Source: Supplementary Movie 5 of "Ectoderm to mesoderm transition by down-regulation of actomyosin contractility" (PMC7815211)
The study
The authors take ectoderm and mesoderm from early Xenopus gastrulae, as single cells or explants, and test how the Rho/Rock pathway, which controls actomyosin contractility, affects cell shape, adhesion and movement. Two proteins studied are Rnd1, a small GTPase, and Shirin, a RhoGAP.

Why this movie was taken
It belongs to the loss-of-function tests on single cells. Dissociated cells were plated on fibronectin and left to adhere (45-60 min in the methods) before bright-field imaging, 10x objective; no fluorescent marker is shown. Six labelled panels. Top: control ectoderm, control mesoderm, mesoderm + Rnd1MO (morpholino against Rnd1). Bottom: mesoderm + ShiMO (morpholino against Shirin), ShiMO + 75 pg Shirin mRNA, ShiMO + Y27632 (Rock inhibitor). One frame every 2.5 min; printed clock 00:00:00 to 01:12:30. No scale bar is visible; the time of inhibitor addition relative to this clock is not stated.

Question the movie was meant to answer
How do the shape, surface activity and movement of single cells compare among the six conditions?

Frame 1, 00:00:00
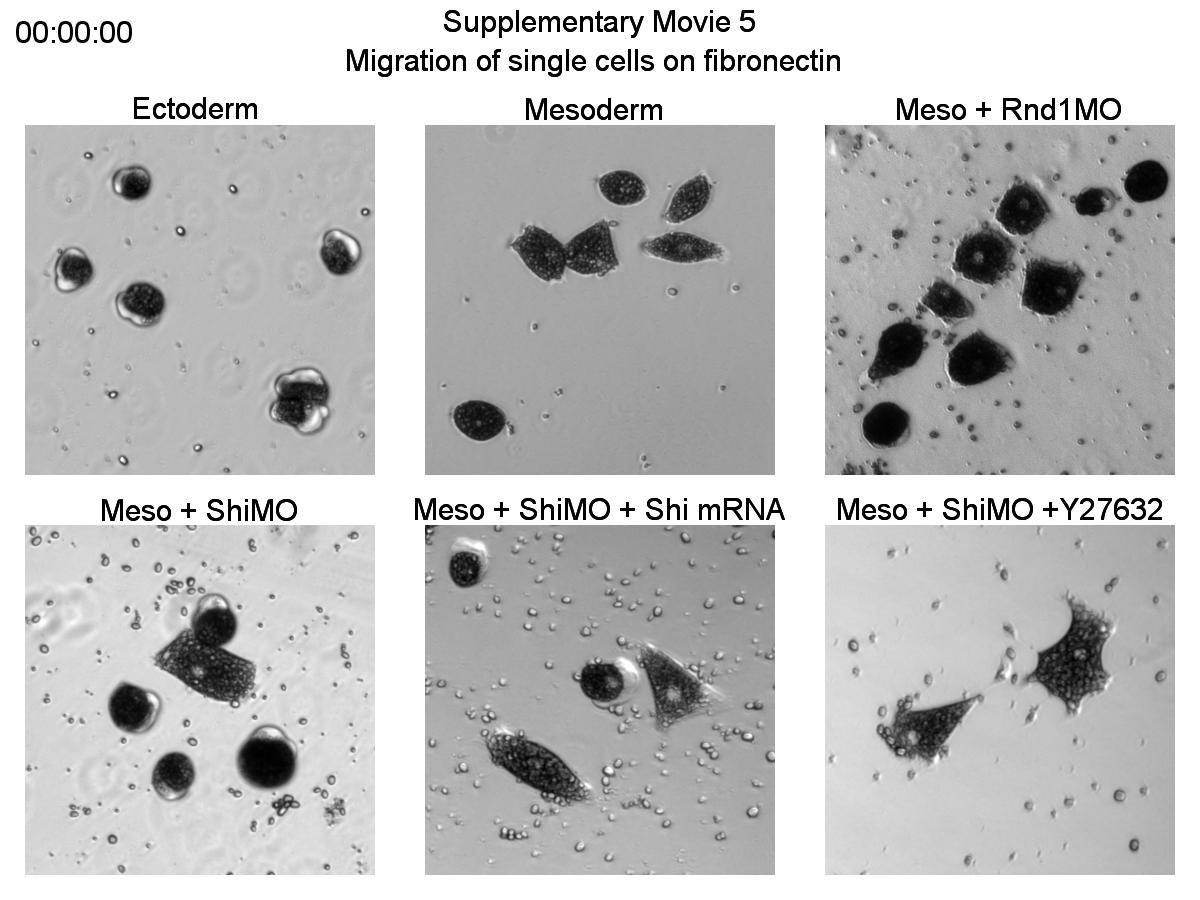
These are single cells from the early Xenopus gastrula, each settling a contest between cortical tension and grip on fibronectin. Rho, acting through Rock, activates myosin II and tightens the actin cortex. High tension keeps a cell round and can push cytoplasm out as blebs where the cortex tears or detaches from the membrane, whereas lower tension lets integrin adhesions and actin protrusions spread the cell. Rnd1 and the RhoGAP Shirin would both be expected to restrain Rho in mesoderm, so removing either one tests whether mesoderm needs that brake to spread and crawl.

After the adhesion period, the two tissues already differ. Ectoderm cells are round, their dark yolk-filled bodies capped by clear, yolk-free blebs, while most control mesoderm cells have spread into spindles or polygons. Four of five Shirin-depleted cells resemble ectoderm, but one is well spread, perhaps through uneven morpholino dose. Rnd1-depleted cells are mixed: several are angular with short edge protrusions, others rounded. With Shirin mRNA, two cells are spread and two still round and blebbed, suggesting partial rescue. Both Y27632 cells are flat with drawn-out points and concave edges, as expected if Rock drives the rounding. Cell numbers are small, and one frame cannot show movement or bleb turnover.

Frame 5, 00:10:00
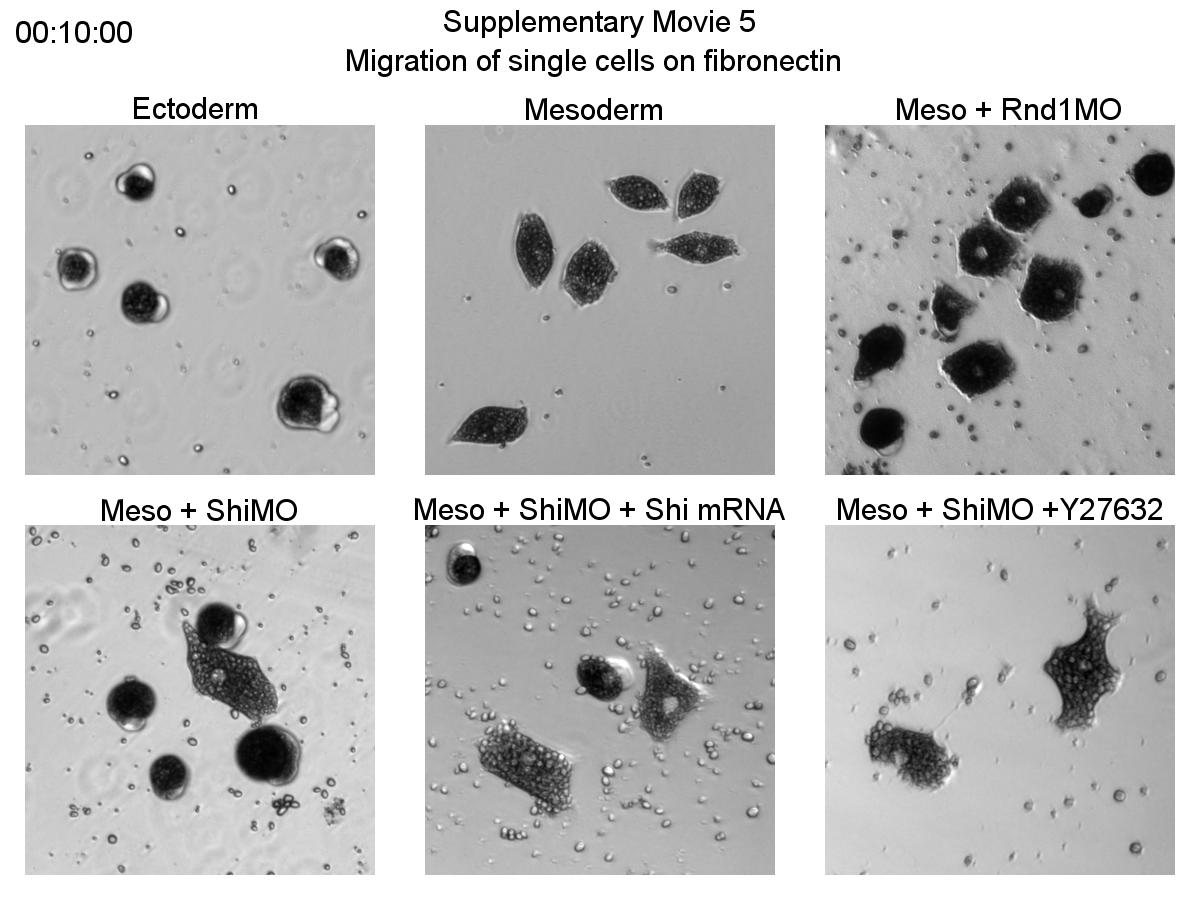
Spread cells turn their grip on fibronectin into movement, while round cells spend their cortical activity on blebs that take them almost nowhere. In control mesoderm, the touching pair lets go between 5 and 7.5 min and each partner reshapes, while the isolated oval cell draws out into a spindle and shifts, as if gaining polarity. Ectoderm cells show blebs at new sites in almost every frame while their bodies stay nearly still. In other cells a bleb swells in 10-30 s and a regrown cortex pulls it back within 1-2 min [PMC4632591], so successive frames here probably show different blebs.

Round Shirin-depleted cells do the same, but their spread neighbour turns, lengthens and reaches the largest round cell. Most Rnd1-depleted cells change their edges with little net movement, and one round cell carries a clear bleb at changing sites. With Shirin mRNA, the spread cells remodel while both round cells keep blebbing.

Under Y27632, one cell withdraws its long process within 2.5 min and moves away from its neighbour, leaving a thin strand, probably a retraction fibre. Rock inhibition therefore has not abolished retraction; membrane tension or residual contractility could drive it.

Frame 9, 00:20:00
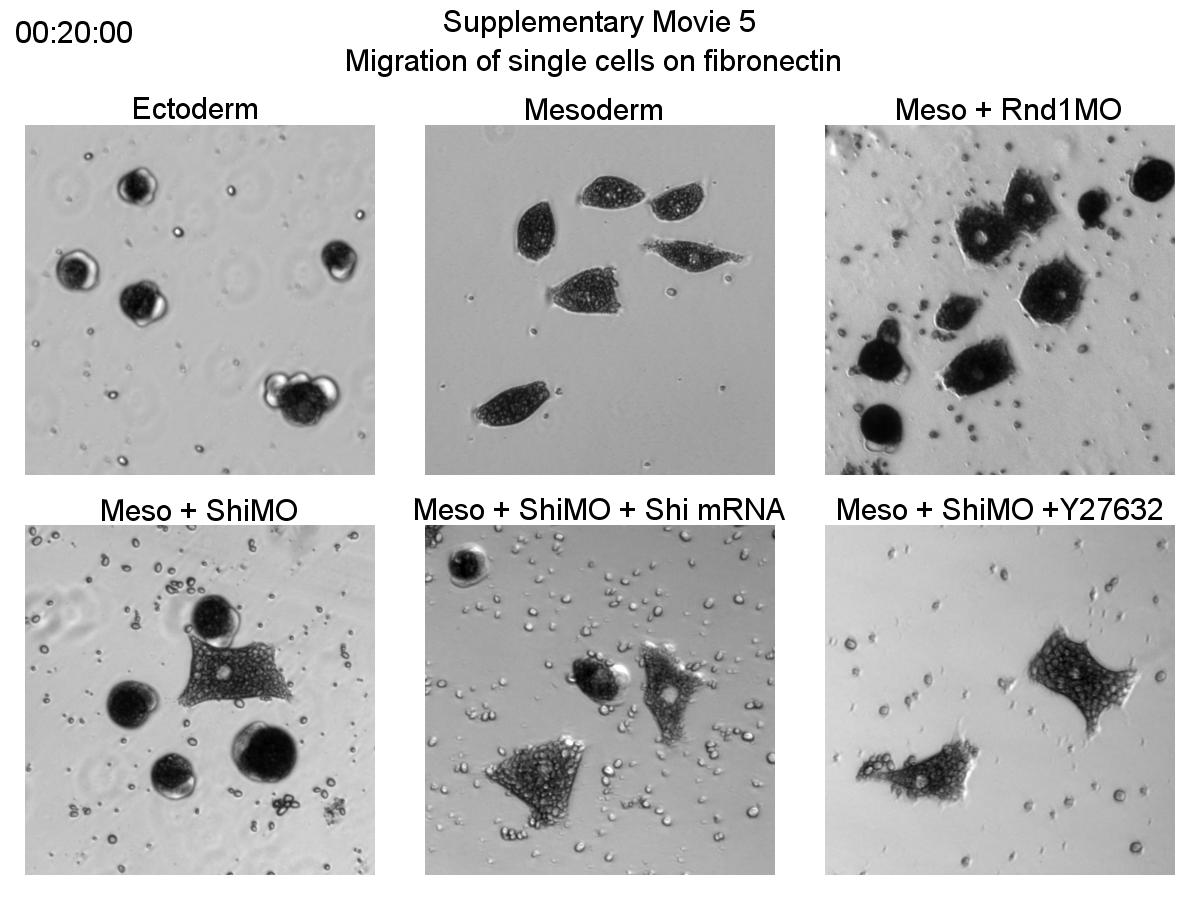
Mesoderm cells alternate between releasing and re-extending, which lets them rebuild their polarity without losing their grip. One partner of the former control pair shortens from a spindle to an oval by 15-17.5 min, then grows a pointed end again, while the other becomes a fan with one broad, ragged edge and a tapered opposite end. The isolated cell shortens, then elongates again along a slightly tilted axis and shifts about half a cell diameter toward the group. Two other control cells, apart at 10 min, reach each other by thin tips by 15 min, a new contact made by extension.

One Rnd1-depleted cell goes the other way: it withdraws its tail, rounds up and sprouts a yolk-filled knob plus clear blebs. Excess cortical tension overcoming adhesion could explain this, though failing attachment could too. The largest ectoderm cell ends with a crown of several blebs, while ectoderm bodies stay put.

The spread Shirin-depleted cell lets go of its large round neighbour and broadens, whereas the round ones keep blebbing. Rescued and Y27632-treated spread cells reshape without obvious blebs; the upper Y27632 cell withdraws one process by 17.5 min and lengthens along another axis, so active remodelling persists with Rock inhibited.

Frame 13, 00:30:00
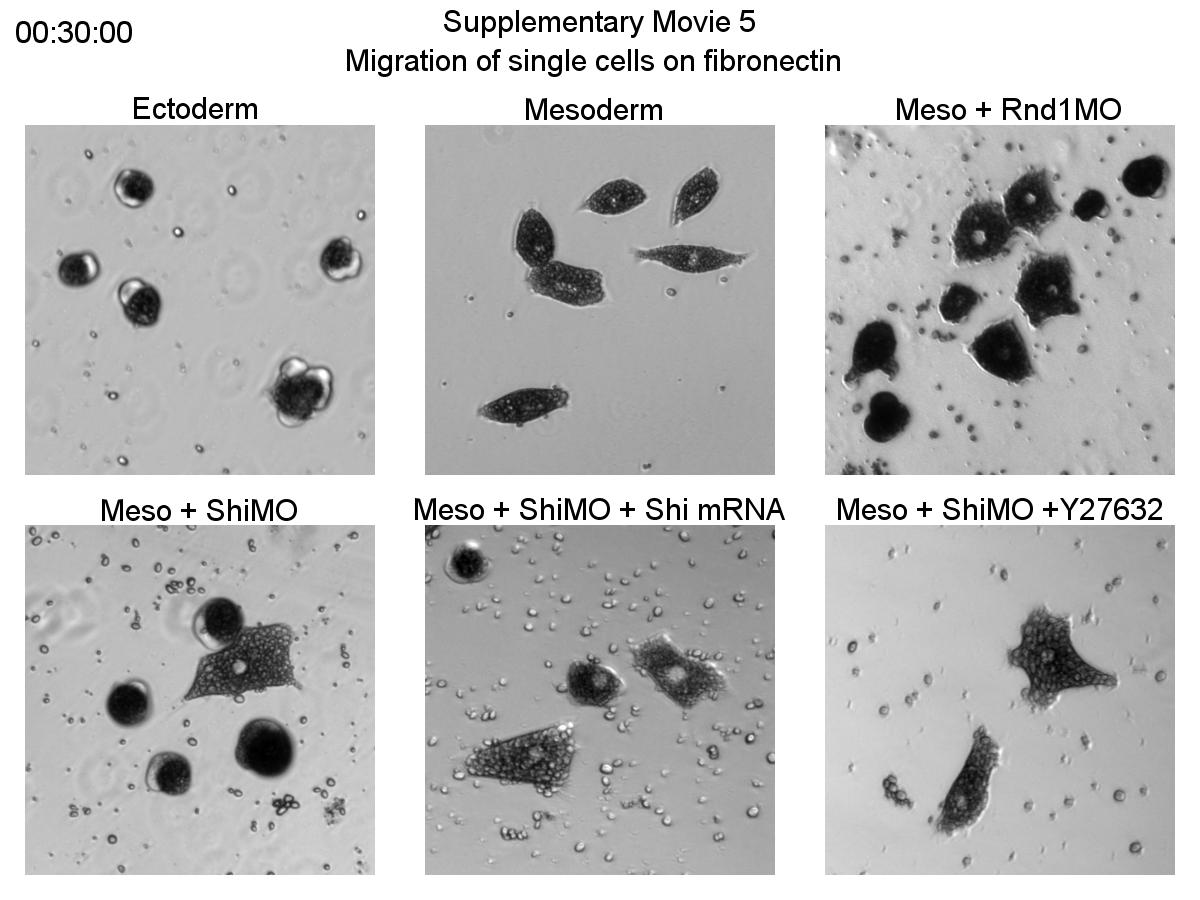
Blebbing and spreading prove to be interchangeable states rather than fixed fates. The central Shirin mRNA cell, round and blebbed at 25 min, gains angular corners at 27.5 min and a thin flattened margin by 30 min, strengthening the case for partial rescue. Its large bleb is missing at 30 min, but one frame cannot tell lasting loss from a pause between blebs. The Rnd1-depleted cell that had rounded up grows a second yolk-filled knob by 25 min, then resorbs both and shows two short protrusions at 30 min. Its neighbour shows clear blebs at changing sites, then bulges out a yolk-filled lobe.

Under Y27632, one cell withdraws its tail by 22.5 min and narrows into a spindle. The clump left behind is probably loose yolk granules, since a similar ring had lined this cell's margin from the start and been dragged along, so it is weak evidence that the tail tore. Its neighbour gathers into a broad scalloped end and one drawn-out tail.

The control mesoderm fan and its oval former partner meet again by 27.5 min, so their separation was not lasting avoidance, while the upper pair parts by 25 min. Ectoderm and round Shirin-depleted cells still bleb largely in place.

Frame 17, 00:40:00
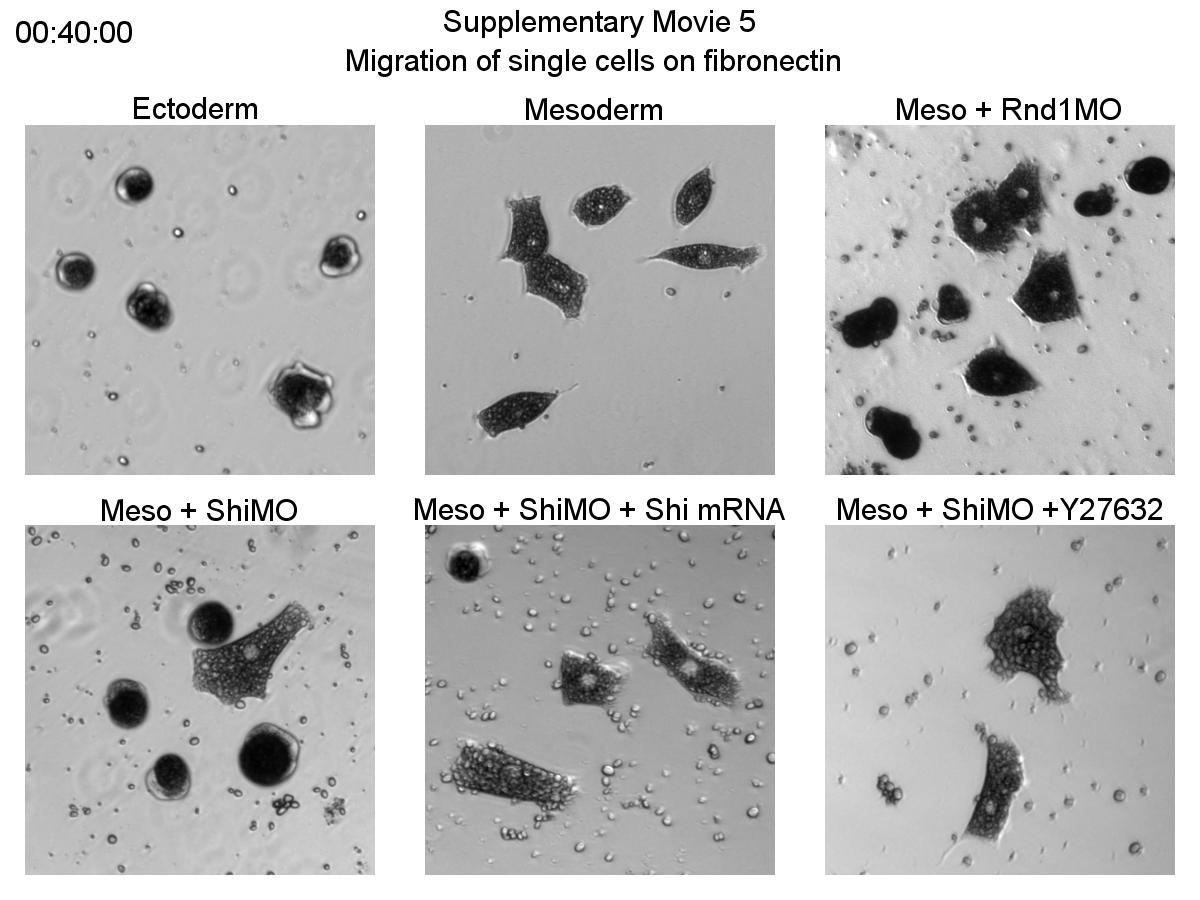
Without Rnd1, the least attached mesoderm cells cycle through cortical deformations that yield little net movement. The cell with two protrusions has lost them by 32.5 min and its body shifts a little under half a cell diameter, so the foothold was short-lived. It becomes two-lobed, rounds up by 37.5 min, then turns two-lobed again along a new axis. Its neighbour cycles similarly, and a small cell also splits into lobes by 40 min. Yolk fills most lobes, so whole cytoplasm is moving, probably squeezed by an unevenly contracting cortex. The spread Rnd1-depleted cells hold their grip, and two of them press together along a widening contact until their outlines merge.

Under Y27632, one cell withdraws its long tail by 32.5 min and broadens its opposite edge, then stretches another toward its neighbour. Macrophages lacking RhoA and RhoB retract tails poorly [PMC4848558], yet this cell still releases its rear with Rock inhibited.

The spread Shirin-depleted cell gathers itself, then polarizes into a broad end and a long tail, while its round companions bleb in place. The recovered Shirin mRNA cell flattens further and its pale nucleus shows clearly, but a bleb is back at one corner by 32.5 min, so spreading and blebbing coexist in one cell. The control mesoderm pair stays in contact while both partners reshape, and ectoderm bodies stay nearly stationary.

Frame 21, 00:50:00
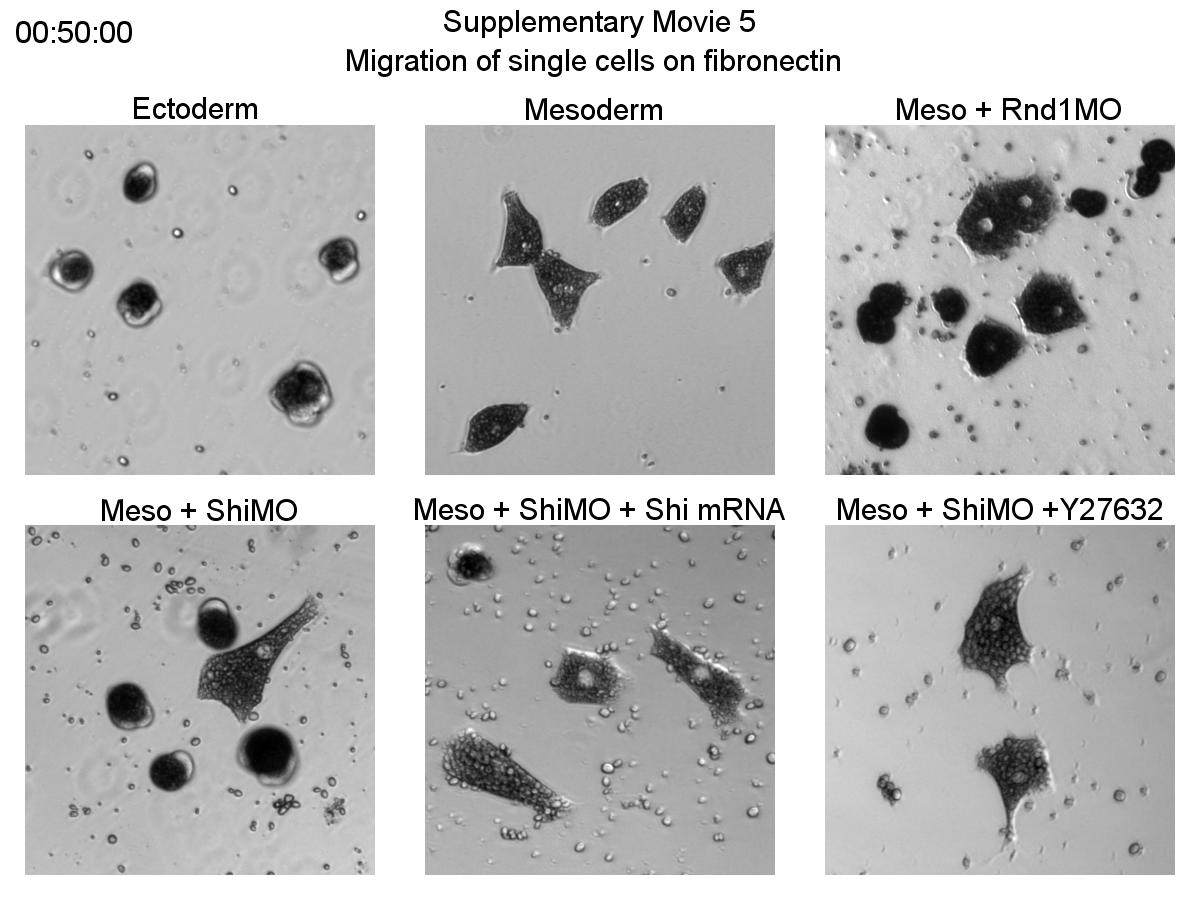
Control mesoderm now completes a clear crawling step, in which the rear retracts as the front advances. The spindle with the long tail widens its leading edge into a fan by 45 min while its tail tip follows at every frame, leaving a small speck by 42.5 min, and the last of the tail is drawn in fastest between 47.5 and 50 min as the cell reaches the field's edge. Actin-driven protrusion probably pulls while rear adhesions yield a little at a time.

The lower Y27632 cell takes a similar shape, changing from a narrow strip to a broad front with a thin tail, so Shirin-depleted cells can polarize with Rock inhibited; its neighbour withdraws its latest tail by 42.5 min and leaves fragments. The spread Shirin-depleted cell without the inhibitor mainly stretches: its two ends creep outward in opposite directions, so which end leads is uncertain.

Among Rnd1-depleted cells, one spread cell reorients, shifts beside its neighbour and compacts, showing limited motility. The loosely attached cells keep swapping lobes, and the outermost round cell abruptly becomes lobed by 50 min. Ectoderm and round Shirin-depleted cells bleb without travelling far, as does the round Shirin mRNA cell. The recovered Shirin mRNA cell still carries its corner bleb at 47.5 min but shows a flat, bleb-free margin at 50 min.

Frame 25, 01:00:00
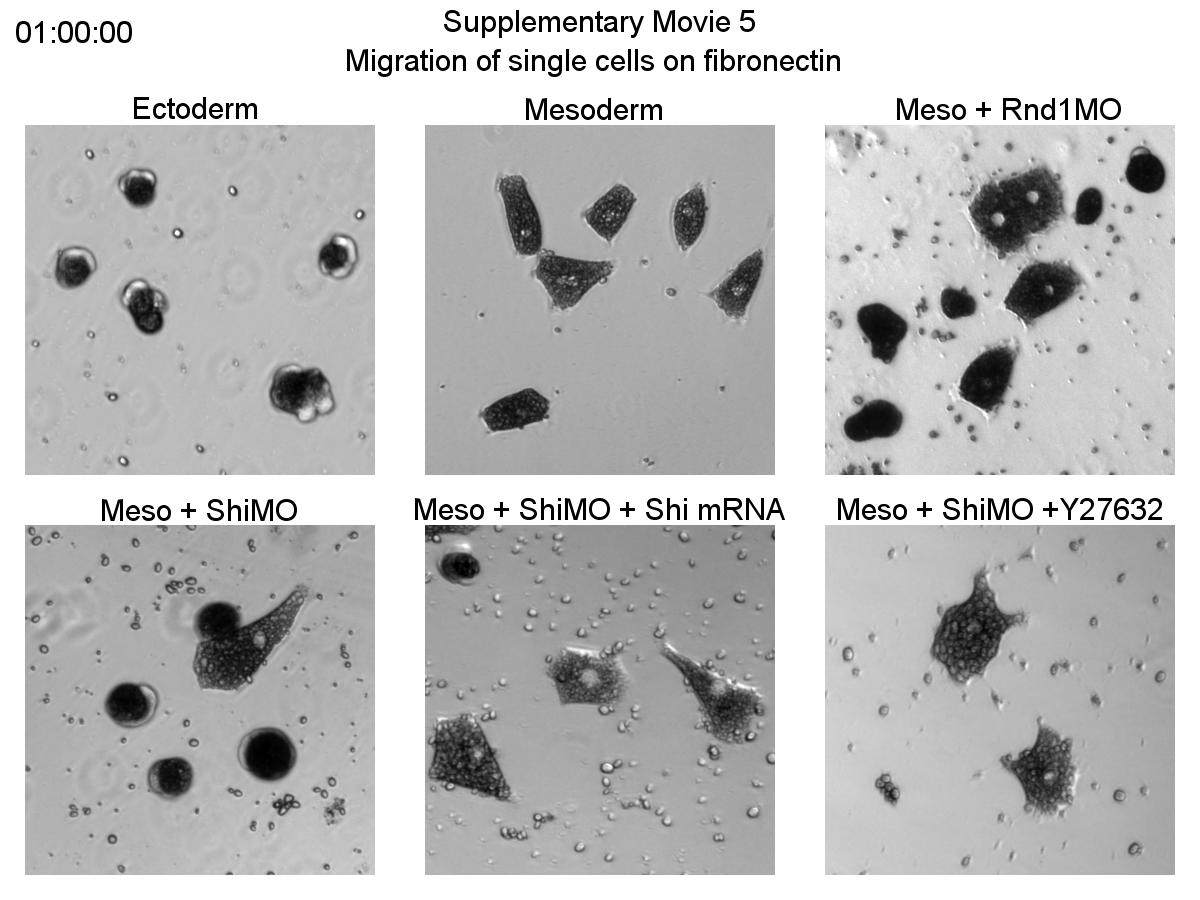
Rear release now resets polarity in several spread cells. The lower Shirin mRNA cell draws in its long tail by 52.5 min and shifts as a compact polygon to the field's edge, so rescued cells can crawl, while its spread neighbour draws out a tail behind a broad front. The lower Y27632 cell loses its tail just as fast, so release does not require full Rock activity, but a thin strand still links it to a fragment at the old tail site. Its neighbour leaves a trail as it withdraws a tip, and one side point stays fixed while the body moves away, stretching it into a process. Some adhesions therefore seem to outlast the cell's advance.

The control cell at the field's edge elongates and comes back into view, so its direction was not persistent. The touching control pair parts by 55 min and nearly closes the gap again by 60 min.

Two spread Rnd1-depleted cells touch at 52.5 min, part by 55 min and move apart, showing limited motility, while the outermost two-lobed cell rounds up by 57.5 min. The central ectoderm cell pushes out a yolk-filled lobe at 60 min, a deformation not exclusive to Rnd1 loss. Round Shirin-depleted cells stay put.

